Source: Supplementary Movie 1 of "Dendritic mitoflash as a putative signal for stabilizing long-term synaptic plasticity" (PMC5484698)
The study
The authors image cultured rat hippocampal neurons to ask whether mitochondrial flashes ("mitoflashes", brief single-mitochondrion events already known from other cell types) have any relation to lasting size changes of dendritic spines.

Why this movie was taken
It is part of the basic description of dendritic mitochondria, before the plasticity experiments; no stimulation is described for it. One neuron, 18 days in culture, co-expresses mt-cpYFP (green, in the mitochondrial matrix, used as the mitoflash sensor) and actin-mCherry (red, shows the spines). Red is a maximum projection of 6 planes 1 µm apart; green is a single chosen focal plane. Left: the image, with a clock (min:s) and a 10 µm scale bar. Right: a black panel for traces of fluorescence change over time (scale 0.2 ΔF/F0, 50 s). Arrowheads were added by the authors to point out sites of interest. 94 time points, 7.83 s apart, about 12 min.

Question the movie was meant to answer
Does the mt-cpYFP signal of dendritic mitochondria change over time, and if so where, how much and for how long; do the mitochondria move?

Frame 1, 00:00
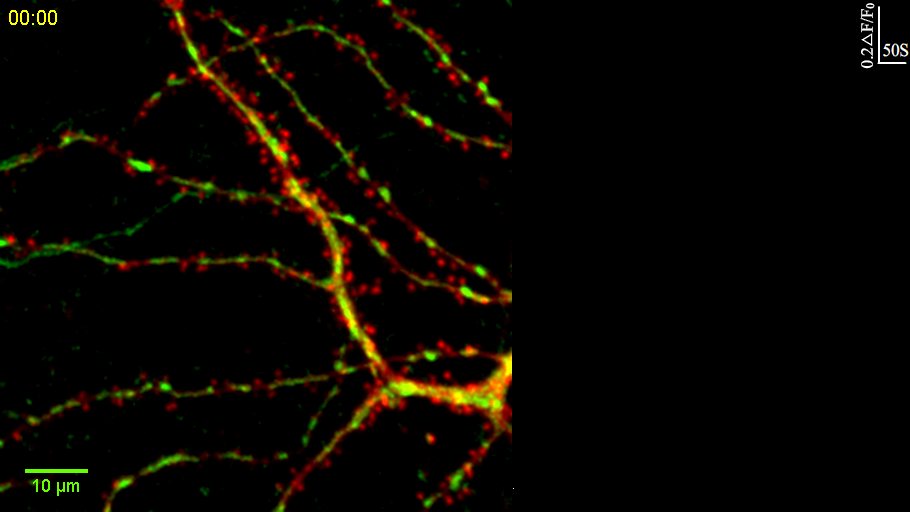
This is a mature hippocampal neuron whose dendrites carry excitatory synapses on actin-rich spines and house mitochondria in their shafts. Actin-mCherry picks out the spines as dense rows of puncta along a thick dendrite running from what is probably the cell body, at the edge of the field, and along thinner branches. mt-cpYFP lies almost entirely in the shafts, so the spines probably draw on mitochondria at their base rather than inside them. In the thick dendrite the mitochondria crowd into a nearly continuous band; in thin branches they appear as separate rods with gaps between them, where single organelles can be followed. A few faint mt-cpYFP processes with little actin and no clear spines may be axons.

Mitochondria make ATP by respiration, buffer calcium and can travel on microtubules. In other cell types, single mitochondria produce mitoflashes, transient cpYFP rises linked to respiratory bursts; whether the sensor reports superoxide, matrix alkalinization or both is debated. The movie asks whether unstimulated dendritic mitochondria do this, and whether they move.

Some mitochondria are already brighter than others, but one frame cannot separate a flash from more sensor, thicker organelles or better focus. The trace panel is empty, so this is the baseline.

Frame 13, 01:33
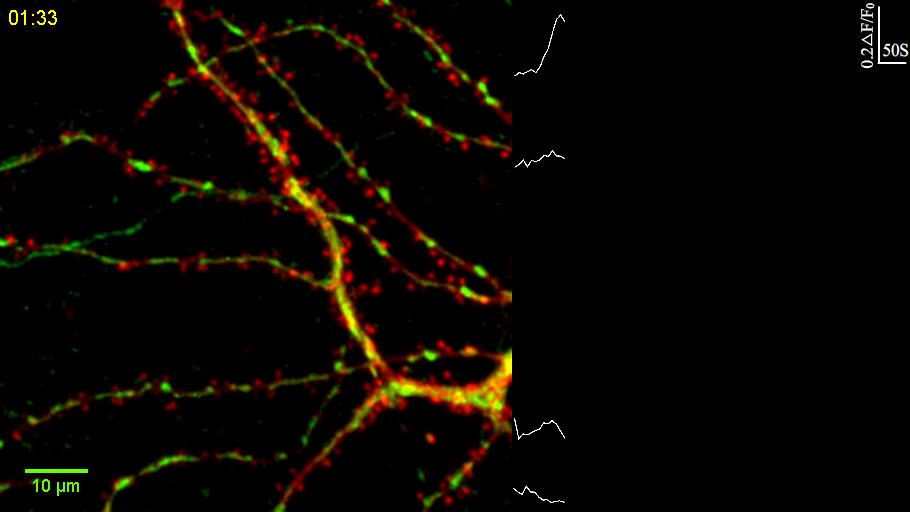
A single mitochondrion in a thin dendritic branch now shows a transient rise in matrix signal without any stimulation. The top mt-cpYFP trace is flat for about 40 s, climbs over roughly another 40 s to about 0.2 ΔF/F0, and has just begun to turn down. The authors' arrowhead at 00:31 marks its source: a rod about 4 µm long, in a thin branch off the thick dendrite, which brightens by nearly half at 01:18 to 01:26 and is fading by 01:33. Mitochondria around it change by less than 10%, and the other three traces wander by only about 0.05 or slightly more. Neither a shared stimulus, bleaching nor a focus shift would easily lift one organelle alone, so the cause is probably local: a change in its respiration, shifting matrix pH, superoxide or both. Whether this is a mitoflash depends on its recovery.

It is not the only active organelle. A small unplotted mitochondrion in a branch on the opposite side of the thick dendrite flares from almost invisible to bright at about 00:39 to 00:47, then fades within half a minute. Mitochondria and spines hold their positions, so these organelles appear anchored over this minute and a half.

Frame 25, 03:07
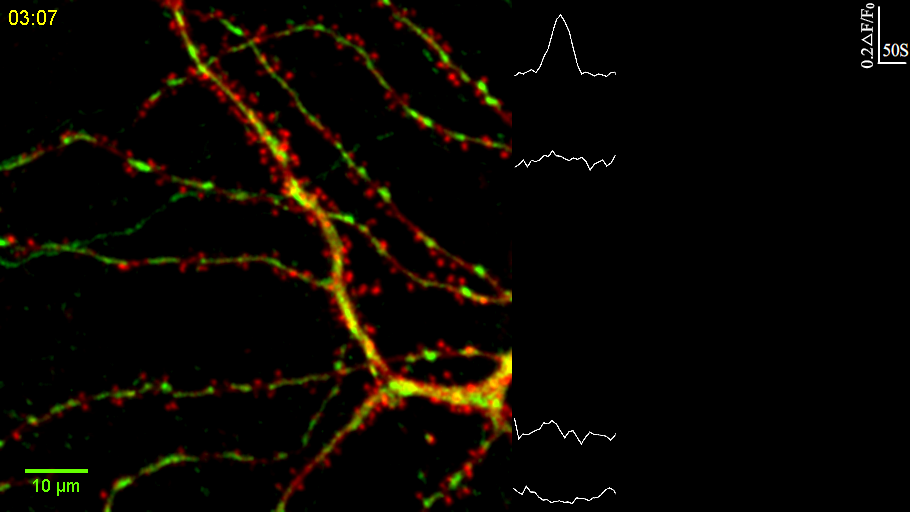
The mitochondrion behind the top trace has now fully recovered, so its rise was a reversible, self-limited event. mt-cpYFP falls from its peak of about 0.2 ΔF/F0 near 01:25 to baseline by about 02:05, then stays flat for the remaining minute. The whole event lasts roughly 80 s, with a decay about as long as the rise, which fits a single, rather slow mitoflash. Matrix chemistry was probably pushed briefly toward higher pH, more superoxide or both, then restored as respiration and proton balance reset; the sensor cannot say which. Return to the same level argues against bleaching or lasting damage, and nearby mitochondria that stayed steady argue against focus. The other three traces keep wandering by about 0.05, so the event did not spread to those sites.

Unplotted organelles are active meanwhile. A mitochondrion about 4 µm long in a thin side branch of the thick dendrite brightens by about 0.6 at 02:13 and recovers within some 15 s. In a faint process with little actin, possibly an axon, mt-cpYFP then roughly doubles in patches along about 16 µm at 02:20 to 02:37 and fades; connected mitochondria may have flashed together, although local focus is harder to exclude there. Mitochondria and spines hold their positions, so flashing needs no obvious organelle movement.

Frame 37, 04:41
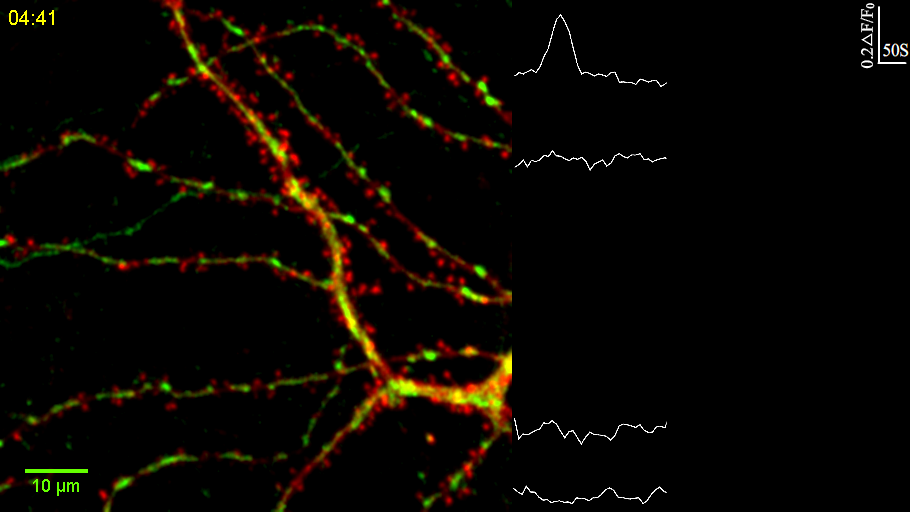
The flashed mitochondrion stays quiet for more than two and a half minutes after recovering, so in this organelle the matrix excursion looks like an isolated event rather than the first beat of a rhythm. Its mt-cpYFP trace eases down by about 0.03 ΔF/F0 after 03:20 and holds there. That is within the drift of the other sites, so mild bleaching or a small focus change could explain it, as could a slightly lower matrix pH. The other three traces still wander by about 0.05 without a discrete peak, which suggests their respiration and proton balance stay near steady state.

The neuron as a whole is not quiet. An unplotted mitochondrion in a thin side branch, not far from where it joins the thick dendrite, brightens by about 0.6 at 04:26 to 04:34 and is already dimming at 04:41. Neighbouring mitochondria and the actin in its own dendrite do not change, so a brief local flash explains it better than focus or movement. Most other mitochondria and the spines keep their places, with no clear long-range transport.

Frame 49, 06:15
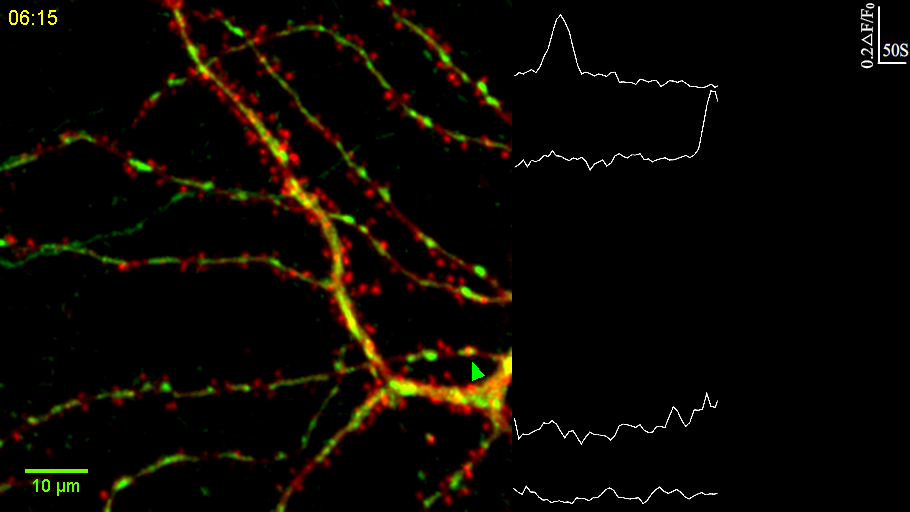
A second plotted site has now flashed spontaneously, faster than the first. Its mt-cpYFP trace stays level for more than five minutes, lifts at about 05:30, climbs most steeply between 05:44 and 06:00 to slightly above 0.2 ΔF/F0, and has just started to fall. This rise takes about 30 s, against 40 s before, so the matrix probably alkalinized, produced superoxide or both more abruptly. The first mitochondrion stays quiet, so the two sites act independently.

The flash occupies a long stretch. The arrowhead at 05:28 marks the dendrite leaving the branch point near the probable cell body, and mitochondria along nearly 15 µm of it brighten together, most strongly at the end away from the branch point, which may lead by a few seconds. This could be one elongated mitochondrion or several coupled ones; in other cells, flashes spread between contiguous mitochondria [PMC3981180]. The arrowhead now on a thin nearby dendrite may mark another onset, but no clear brightening is visible yet.

The third trace creeps up unevenly by about 0.1, which is not yet a flash. An unplotted mitochondrion in the thick dendrite, beside a branch point, also brightens briefly at 05:44. The side-branch mitochondrion of 04:26 is back at rest by 05:00. Mitochondria remain largely in place.

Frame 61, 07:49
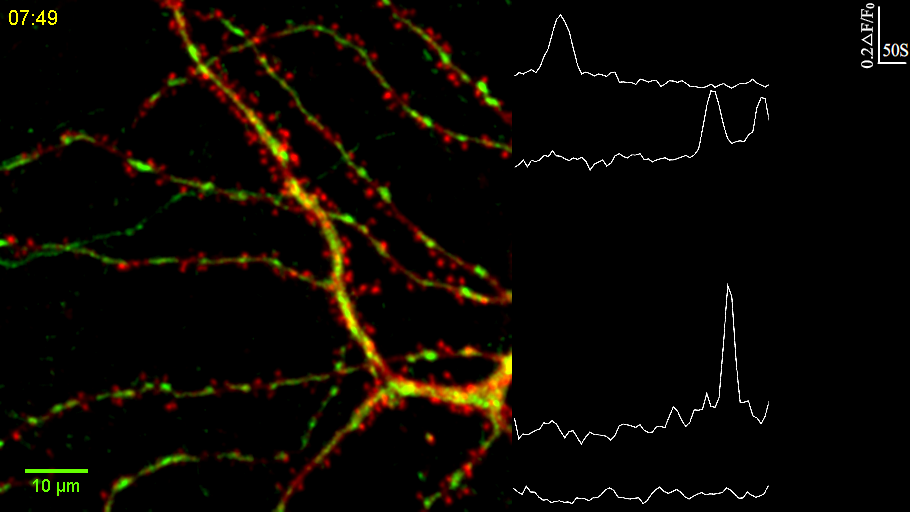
A third mitochondrion has now flashed, and the second site has flashed twice, so matrix excursions recur in this unstimulated neuron at separate sites with their own timing. In the third trace, mt-cpYFP jumps by about 0.45 within 15 to 20 s from 06:17, then falls back to its pre-flash level by about 06:55, making this flash larger and faster than the others plotted so far. The arrowhead at 06:15 did mark an onset: the compact mitochondrion beside it, in the thin dendrite near the probable cell body, is brighter at 06:31 and dimmer again by 06:47.

The second site stops falling about 0.05 above baseline, then climbs from about 07:18 to a second peak near 07:36, about 90 s after its first. The new arrowhead at 07:18 marks the same dendrite, and the same stretch of mitochondria brightens. Its far end responds almost as strongly as before, whereas the part nearer the branch point gives only about half its first response. Mitochondria that had flashed before are therefore flashing again, rather than fresh neighbours; incomplete recovery, clearest at the far end, may have left them primed.

An unplotted mitochondrion in the thin side branch also repeats, brightening by about 0.8 near 07:10 after its 02:13 flash. The other two traces stay flat, and mitochondria keep their places.

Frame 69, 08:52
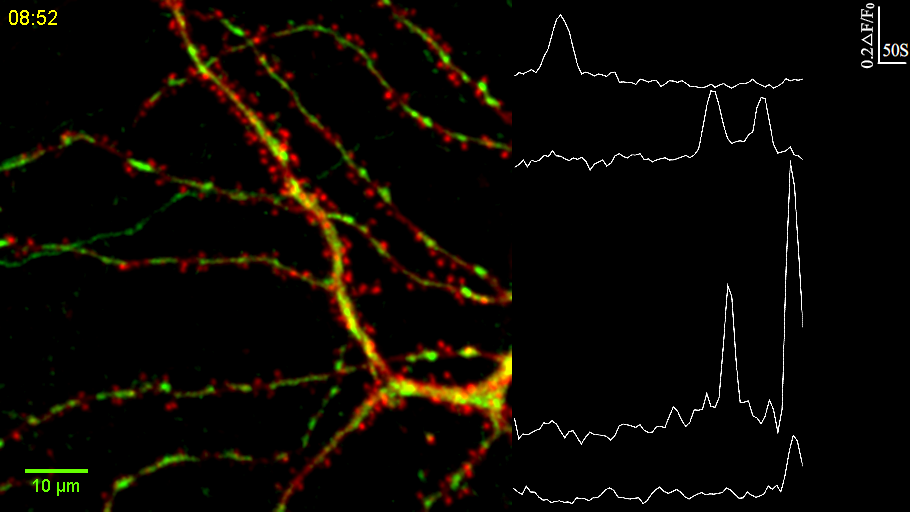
The third mitochondrion flashes again, far more strongly: its mt-cpYFP signal roughly doubles within about 15 to 20 s from 08:11, peaks near 08:29, and by 08:52 has lost over half of that rise. An arrowhead at 07:57 marks this same thin dendrite near the probable cell body, where the same compact mitochondrion visibly brightens as the trace climbs. Because it had recovered from its 06:33 flash more than a minute and a half earlier, incomplete recovery is not required for repetition.

The fourth mitochondrion flashes for the first time, rising about 0.2 almost simultaneously and peaking about 8 s later. The 08:13 arrowhead marks it: a rod about 4 to 5 µm long in another thin dendrite, roughly 55 µm away, brightens at 08:29 to 08:44 and fades by 09:00. Unplotted mitochondria are active too. One in a fine process about 20 µm from the third is already raised at 07:49 and brightest at 08:44, and a stretch in a distant thin dendrite brightens near 08:21. A shared calcium or activity signal could link some of these, but with so many sites flashing at scattered times, coincidence is at least as likely. The first mitochondrion stays flat, the second site returns to baseline, and most neighbours do not change, which argues against a neuron-wide matrix change or focus shift. The mitochondria flash without obvious movement.

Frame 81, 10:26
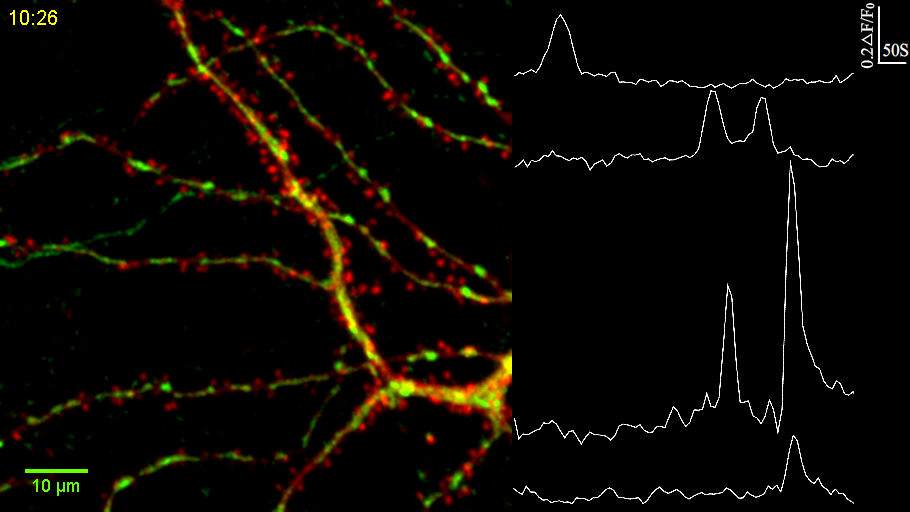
Two of the flashing mitochondria are returning toward rest, and no plotted site starts a new flash. The third mitochondrion recovers in two phases: after its steep first drop, mt-cpYFP declines slowly from about 08:55, then nearly levels off by 10:15. It remains about 0.14 above its immediate pre-flash trough, but closer to the higher level it held between flashes, so lasting change is not established. The fast phase probably marks the end of the matrix excursion, and the tail slower restoration of proton and redox balance.

The fourth mitochondrion is near baseline by about 09:10 and later drifts slightly below it. Its near-synchronous onset with the third therefore did not impose a shared recovery: a common trigger remains possible, but local conditions probably set each flash's size and duration. The first two plotted sites show only small fluctuations.

Flashing continues elsewhere. In another thin dendrite, far from the probable cell body, an unplotted mitochondrion brightens slowly from about 09:30, roughly doubles by 09:55 to 10:03, and falls back close to its resting level after 10:26, a slow course like that of the first plotted flash. Mitochondria and spines largely hold their places, so even the strongest flash was not followed by obvious transport or spine remodelling within two minutes.

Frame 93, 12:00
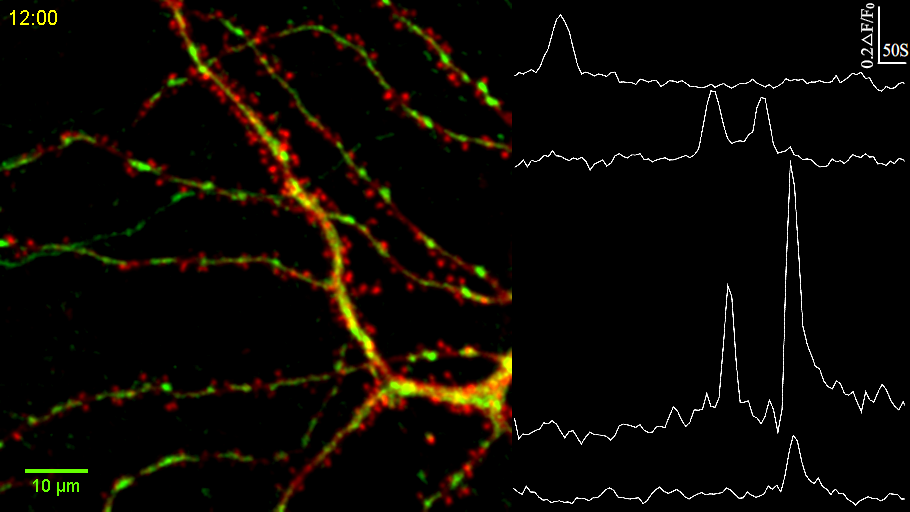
The third mitochondrion completes most of its recovery, and no plotted site flashes again before the recording ends. Its mt-cpYFP signal drops to about its between-flash level by 10:42, then wavers by up to 0.1, with a small hump near 11:25 that is far smaller and less distinct than its flashes. The signal ends near that between-flash level, about 0.1 above where it began, so the large flash left no clear extra shift. The raised level could reflect slightly altered matrix pH or redox state, or focus. The other three sites only drift by about 0.05.

Elsewhere single mitochondria still flash. One in a thin dendrite more than doubles in brightness at 10:50 and recovers within about 40 s. Another, a short rod where a side branch leaves the thick dendrite, more than doubles at 11:29 and is back at rest by 11:53. Neighbours of both stay steady.

Over 12 minutes without stimulation, the four plotted sites produced six flashes of about 0.2 to 1 ΔF/F0, lasting from tens of seconds to a minute or more, and at least ten unplotted sites also brightened transiently. The plotted sites are a selection, so they cannot give a flash rate per mitochondrion. Mitochondria stayed in place, probably tethered to the cytoskeleton near the synapses they serve, as in other cultured neurons [PMC10766606]. Spines show no obvious lasting change, and the movie does not test a link to plasticity.

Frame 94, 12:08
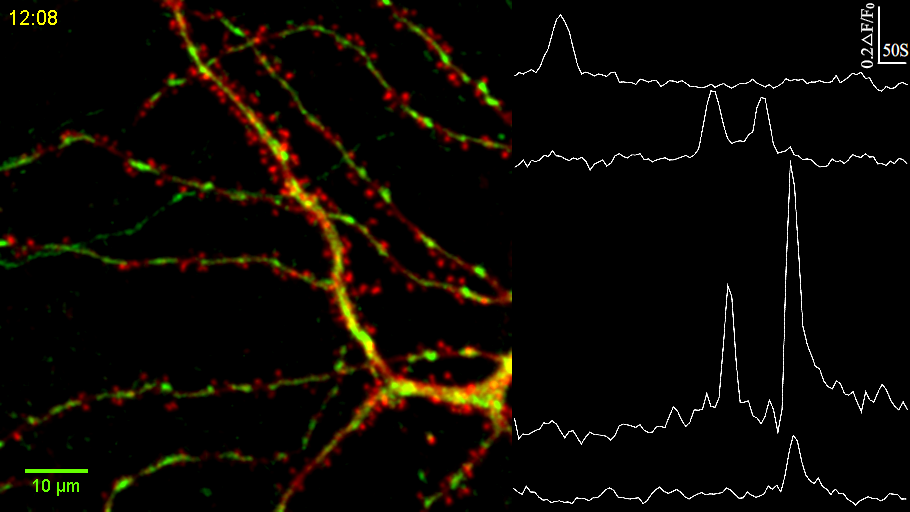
No plotted site begins a mitoflash in these last eight seconds: all four end the recording at or near rest. The third site's mt-cpYFP signal slips only slightly, still about 0.1 ΔF/F0 above its starting level, and the others shift by no more than their usual wander. Mitochondria and spines keep their places.

One frame interval is too short to show a slow trend, but a flash of the steepest kind seen here would probably have begun to show. The quiet ending at these sites therefore supports the earlier reading that, between brief excursions, each mitochondrion's matrix pH and redox state stay near a steady level, probably held by balanced respiration and proton flow. Quiet at four sites does not mean that the whole neuron is quiet, since others flashed within the last minute. The ending says nothing about what triggers a flash. The third site's raised level remains unexplained, but its creep began before its first flash, so flashing alone need not have caused it.

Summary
In this mature hippocampal neuron, mitochondria sit along the dendritic shafts beneath actin-rich spines, where they can supply ATP and buffer calcium near synapses. mt-cpYFP reports their matrix chemistry: a rise probably means higher pH, more superoxide or both. Without stimulation, this chemistry stays near a steady level, broken by brief local excursions. One 4 µm mitochondrion in a thin branch flashes slowly, peaking near 01:25 and recovering by about 02:05. A second site, nearly 15 µm of a dendrite leaving the branch point, peaks near 06:00 and again near 07:36. A third, a compact mitochondrion in a thin dendrite near the probable cell body, rises by about 0.45 ΔF/F0 near 06:33, then by about 1 near 08:29, with a slow tail. The fourth, about 55 µm away, rises by about 0.2 almost together with that last flash. At least ten unplotted sites also brighten for tens of seconds, from the first minute to near the end, while their neighbours stay steady. Each site keeps its own timing and mostly recovers, so control appears largely local. Mitochondria and spines hold their places throughout.

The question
The movie answers largely yes for the signal and no for movement. mt-cpYFP clearly changes: four plotted sites produce six transient rises of about 0.2 to 1 ΔF/F0, lasting tens of seconds to over a minute. The traces at 03:07, 07:49 and 10:26 show them, and 12:08 gives the full record. Where is clear: at each authors' arrowhead the mitochondria brighten in step with the trace, while mitochondria around them change by about 10% or less and actin does not change. Flashes are therefore local and hard to explain by focus, although single-plane imaging leaves some doubt for faint processes. The plotted sites are a selection, so no flash rate follows. Comparing 00:00 with 12:08, mitochondria are displaced by less than about 0.1 µm in most regions; rapid or out-of-focus movements could be missed.

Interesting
First, five of six plotted rises begin between about 05:30 and 08:15, and the last two start almost together. This need not mean a shared trigger: unplotted mitochondria flash throughout, for instance at 00:47, 04:30, 09:55 and 11:29, and two of six random onsets would often coincide this closely. Confidence that plotted sites are coupled is low; dendritic calcium imaging alongside mt-cpYFP, with activity blocked, and comparison with shuffled onsets of every flash would test it.

Second, the third site's repeat flash is about twice the first and recovers in two phases, ending about 0.1 above its start. The same compact mitochondrion brightens both times, and the baseline began to creep up before the first flash. The size difference is clear, priming of the organelle a guess; imaging with a membrane-potential dye and a pH-matched sensor would help.

Third, the second site's flash covers nearly 15 µm and repeats unevenly: its far end responds almost fully both times, the part near the branch point much less. Flashes spread between contiguous mitochondria in other cells [PMC3981180], so electrical coupling that varies from flash to flash could explain this. The extent is clear and the coupling a guess; faster imaging with a membrane-potential dye and photoactivation to map matrix continuity would tell.

